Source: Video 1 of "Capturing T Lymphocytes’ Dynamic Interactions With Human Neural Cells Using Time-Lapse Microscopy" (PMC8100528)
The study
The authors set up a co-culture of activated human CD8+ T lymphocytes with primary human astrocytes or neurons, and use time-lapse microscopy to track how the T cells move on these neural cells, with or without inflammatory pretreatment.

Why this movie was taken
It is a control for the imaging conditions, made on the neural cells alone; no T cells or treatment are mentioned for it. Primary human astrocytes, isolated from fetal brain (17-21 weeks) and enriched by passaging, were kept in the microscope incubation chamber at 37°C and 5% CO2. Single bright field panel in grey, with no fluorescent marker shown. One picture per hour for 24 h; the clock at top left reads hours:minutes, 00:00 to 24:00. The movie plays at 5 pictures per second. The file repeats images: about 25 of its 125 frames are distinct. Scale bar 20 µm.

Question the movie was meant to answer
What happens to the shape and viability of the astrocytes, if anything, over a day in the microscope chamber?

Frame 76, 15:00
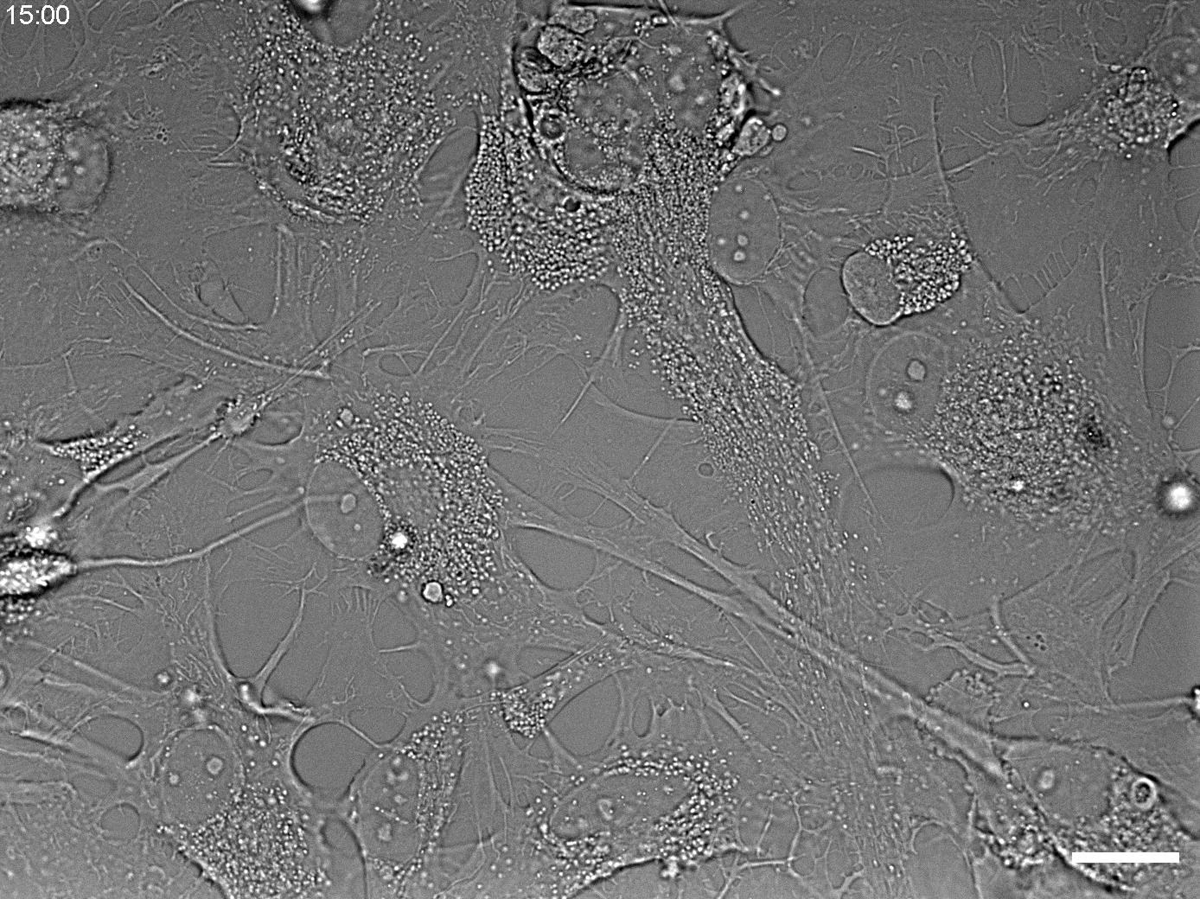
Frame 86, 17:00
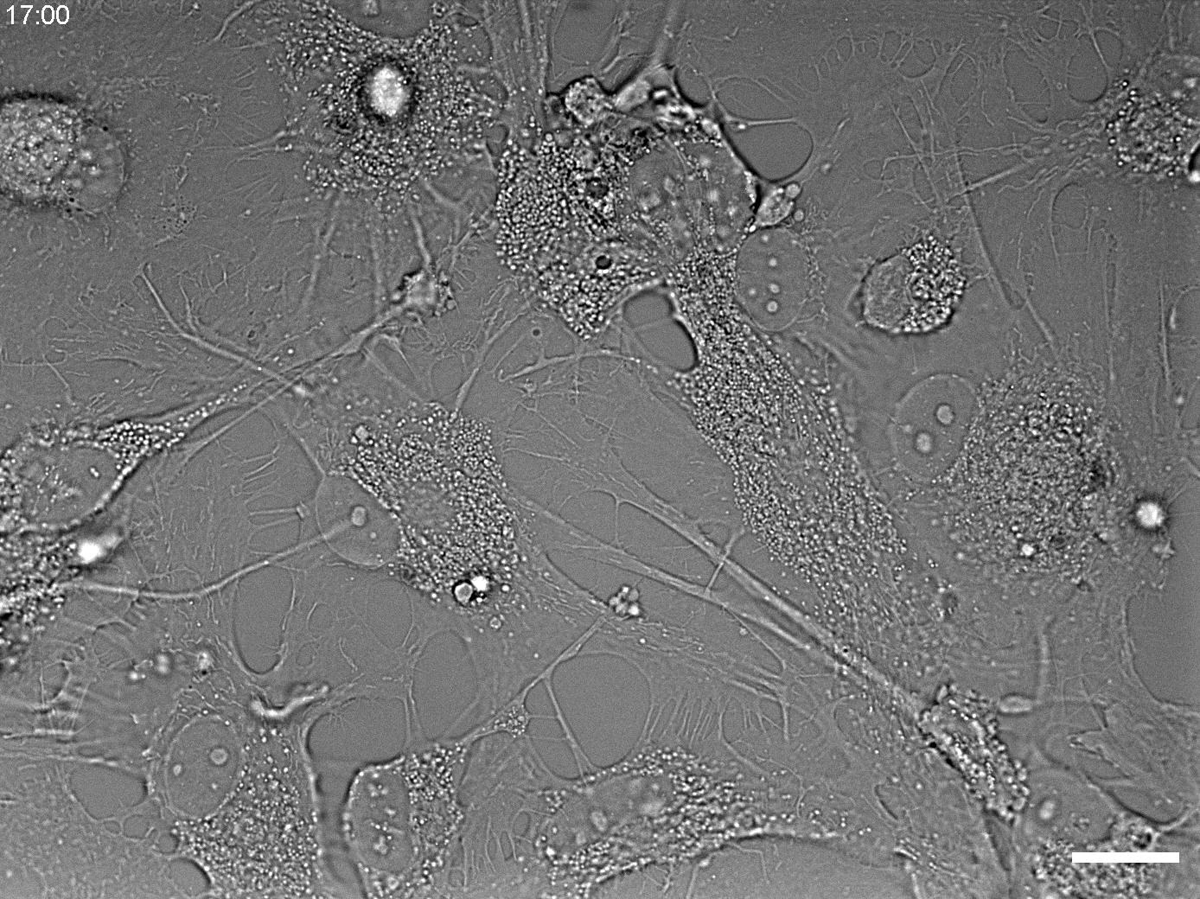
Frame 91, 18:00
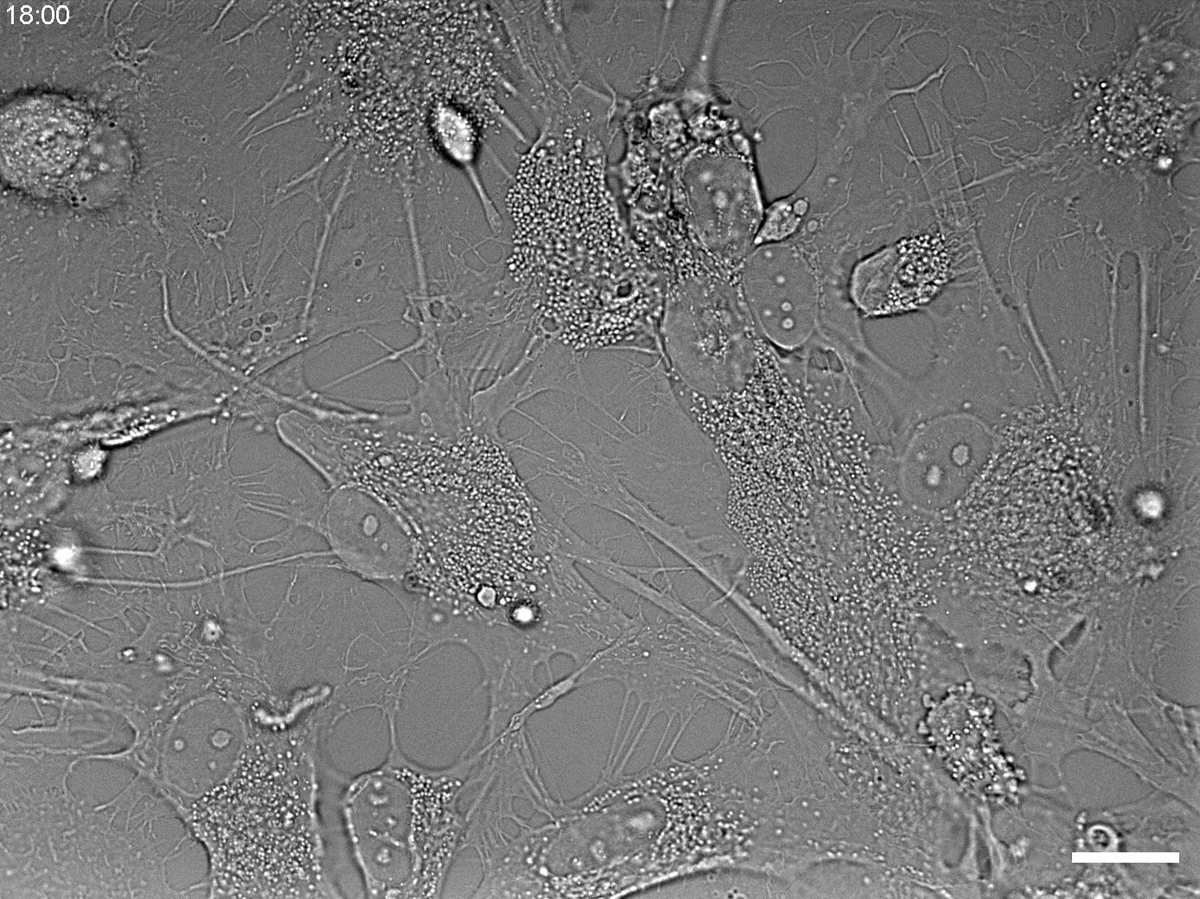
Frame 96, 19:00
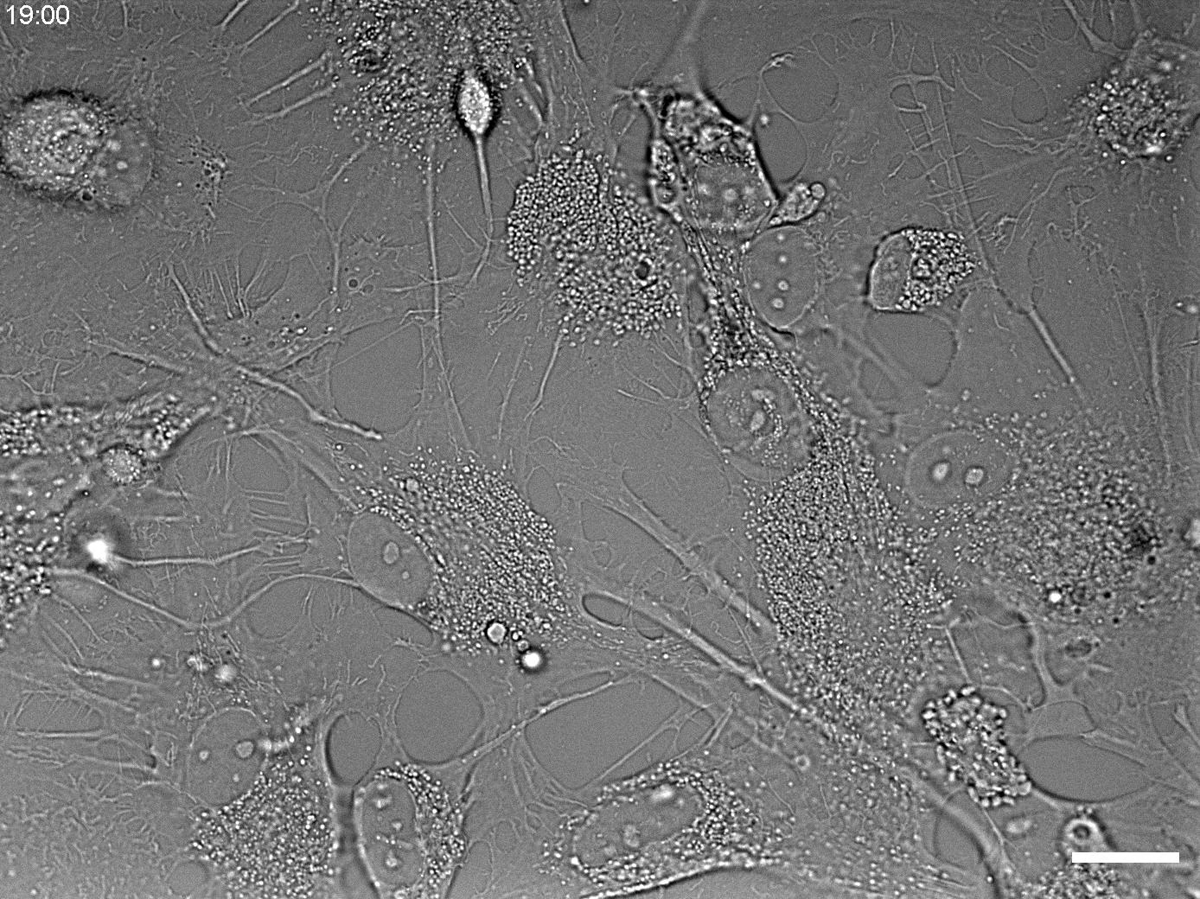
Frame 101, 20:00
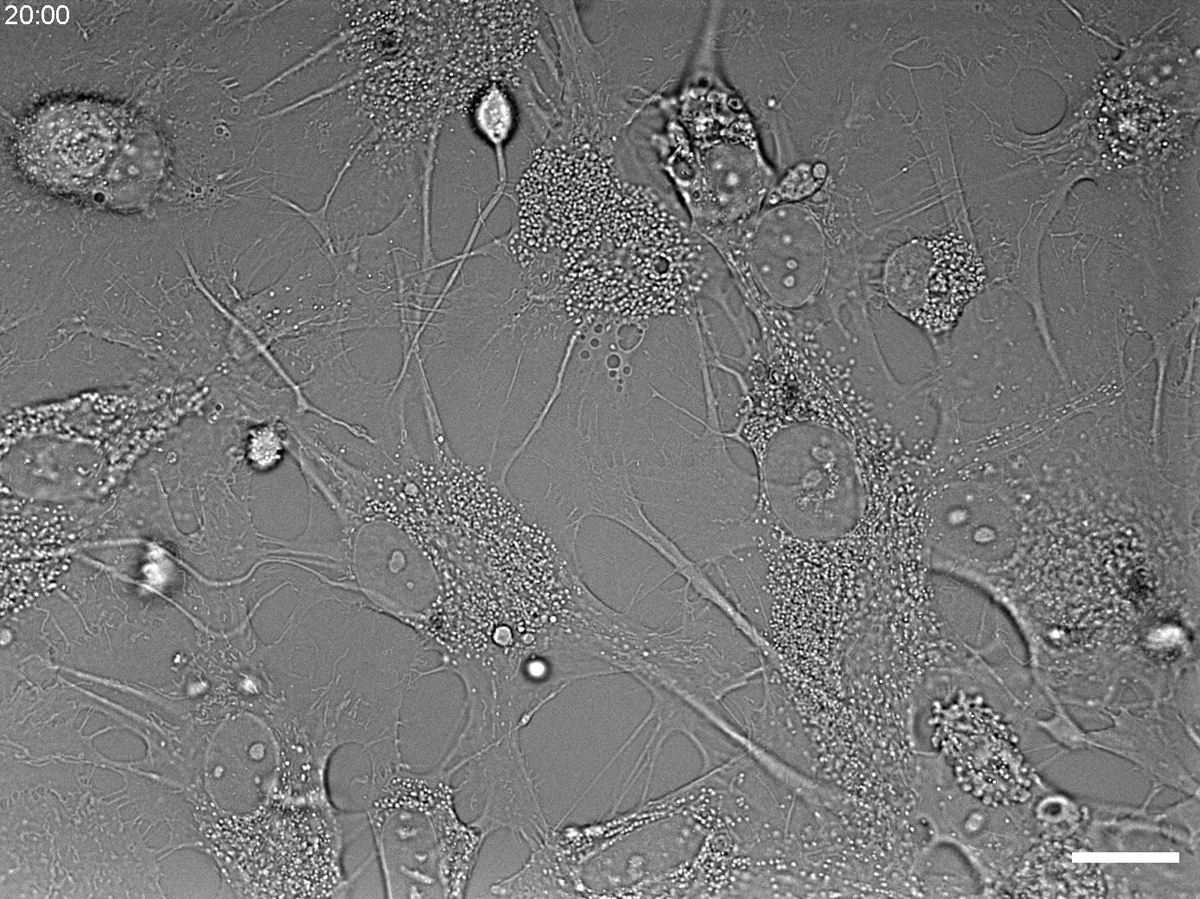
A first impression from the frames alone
Two intact nuclei pass one after the other down the same thin neck, then the emptied rear recoils. Seen: two nuclei lie side by side in one granular, vacuolated body from 13:00. One is below the neck by 18:00. At 22:00 the spindle has no nucleus and a smooth one lies farther down, behind the first. By 23:00 the spindle has lost its upper attachment and its rounded contents sit beside both nuclei. Known: nuclei can be pulled or pushed through constrictions during migration, usually one per cell. Inference: either a binucleate cell moves its nuclei in single file, or one astrocyte follows another along the same path. The background mentions neither. Identity of the second nucleus across the 21:00-22:00 gap is inferred.

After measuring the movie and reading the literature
Two nuclei cross a narrow neck in turn
In one event in a day-long film of human astrocytes, two nuclei that seem to share one cell outline move 60-80 µm past a neighbouring cell, one 3-5 hours after the other; the second appears beyond a neck 3-5 µm wide, and the vacuole-filled tail follows.

This is one event, in one cell or cell pair, in one film. Two tests it needs, a membrane label and pictures every few minutes, cannot be run, and matching the second nucleus by its nucleoli came out against the reading.

At 15:00-17:00 two nuclei lie side by side inside one dark-edged body full of vacuoles, with a stream of granules leading down. Between 17:00 and 18:00 the first crosses, moving about 22 µm down relative to the neighbour's nucleus; by 21:00 it is 67 µm from its partner. The second stays in a rear that thins to a spindle held by a strand above. Between 21:00 and 22:00 it is gone from the rear, and a nucleus lies at the lower mouth of the neck where there was none. At 22:00 a vacuole sits inside the neck; by 23:00 spindle and strand are gone and the vacuoles lie beside both nuclei.

The first reading needs one correction: the neck was thin (3-5 µm) only for the second nucleus. When the first passed, that place was roughly 10-13 µm wide. It appears to be the cell's own tail in a groove beside a neighbour, and is not shown to be a closed pore.

The second nucleus covers 142 µm² before and 337 µm² after (172 and 361 by a second measure). The landed size matches the first nucleus (328 µm²), not the neighbours (102-222 µm²). I infer that a rounded nucleus flattened on landing. Against this, its bright nucleoli before and after do not match, and a small nearby cell loses its visible nucleus in the same hour. That cell's nucleus was far smaller, and a bright rounded body lies where it was. One binucleate cell is my best reading (0.55); two cells in file (0.28) or a nucleus from elsewhere (0.12) remain. The force was not tested.

The other two movies opened offer no test. The source paper uses this film only to say shape and viability looked normal, and shows its first and last pictures; the culture-characterization figure does not count binucleate cells. The nearest paper I opened describes a Schwann cell nucleus travelling along a process before the rear retracts; speeds here resemble those of glioma nuclei. What may be new is only the second nucleus following in the same tail, which ten searches did not turn up. It is a new case of a known kind.

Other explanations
(1) Two overlapping astrocytes, one following the other, about 0.28. FOR: crowded culture; different-looking nuclei; 3-5 h between passages; curved line between the nuclei at 16:00. AGAINST: common outer edge at 15:00-17:00 and merged contents at the end. Not excluded. 
(2) The 22:00 nucleus came from elsewhere, about 0.12. FOR: nucleoli do not match; the small granular cell to the right loses its visible nucleus in the same hour, so two nuclei vanish and one appears. AGAINST: that nucleus was only 93-102 µm²; a bright refractile body lies where it was and its granules stay behind, which fits rounding or death; N and R are still present; the new nucleus lies at the neck mouth, rimmed by the moving cell's granules. 
(3) The nuclei slid over or under the neighbour rather than through a closed pore: compatible with the explanation above and with (1); it changes the word 'through', not the order of events; bright field cannot test it. 
(4) Artefact (stage jump, focus, repeated pictures), below 0.05: positions are relative to neighbours in the same picture.

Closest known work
Nearest opened: PMC3522601, cultured Schwann cells: the nucleus travels more than 100 µm from one end of a process to the other and the rear process retracts. Same: glial nucleus moves along a process, rear then retracts. Differs: described for one nucleus; what is left as new is only the second nucleus following in the same tail. PMC3972233 (opened): glioma cells on line patterns, median speeds 29-50 µm/h, with actin, microtubule and dynein inhibitors. Same: comparable speed (about 20-35 µm/h here). Differs: oscillation on patterns, no binucleate case in passages returned. PMC554097 (opened): binucleate primary human fibroblasts, about cell cycle, not movement. PMC13455339 (opened): migration of giant polyploid cancer cells, no serial passage of nuclei in passages read. Not opened, abstract or title only: PMC4796365 (nuclear squeezing in dendritic cells), PMC5293275 (model of a glioma nucleus in gaps between cells), PMC7552489 (nucleus in pore invasion).

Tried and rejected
Drift correction by phase correlation: erratic, replaced by a local reference. Nucleolus matching across 21:00-22:00: by eye does not match; N's pattern also changes. Automated spot counting in the nuclei: failed its own controls because of overlying granules. Counting nuclei: not decisive, because the small granular cell loses its nucleus in the same hour. Neck width from line profiles: usable only at 21:00 and 22:00. Origin of the pair (failed division or fusion): off the top edge. Ten literature searches found no serial passage of two nuclei in mammalian glia; they match only titles and abstracts, so absence is weak evidence.

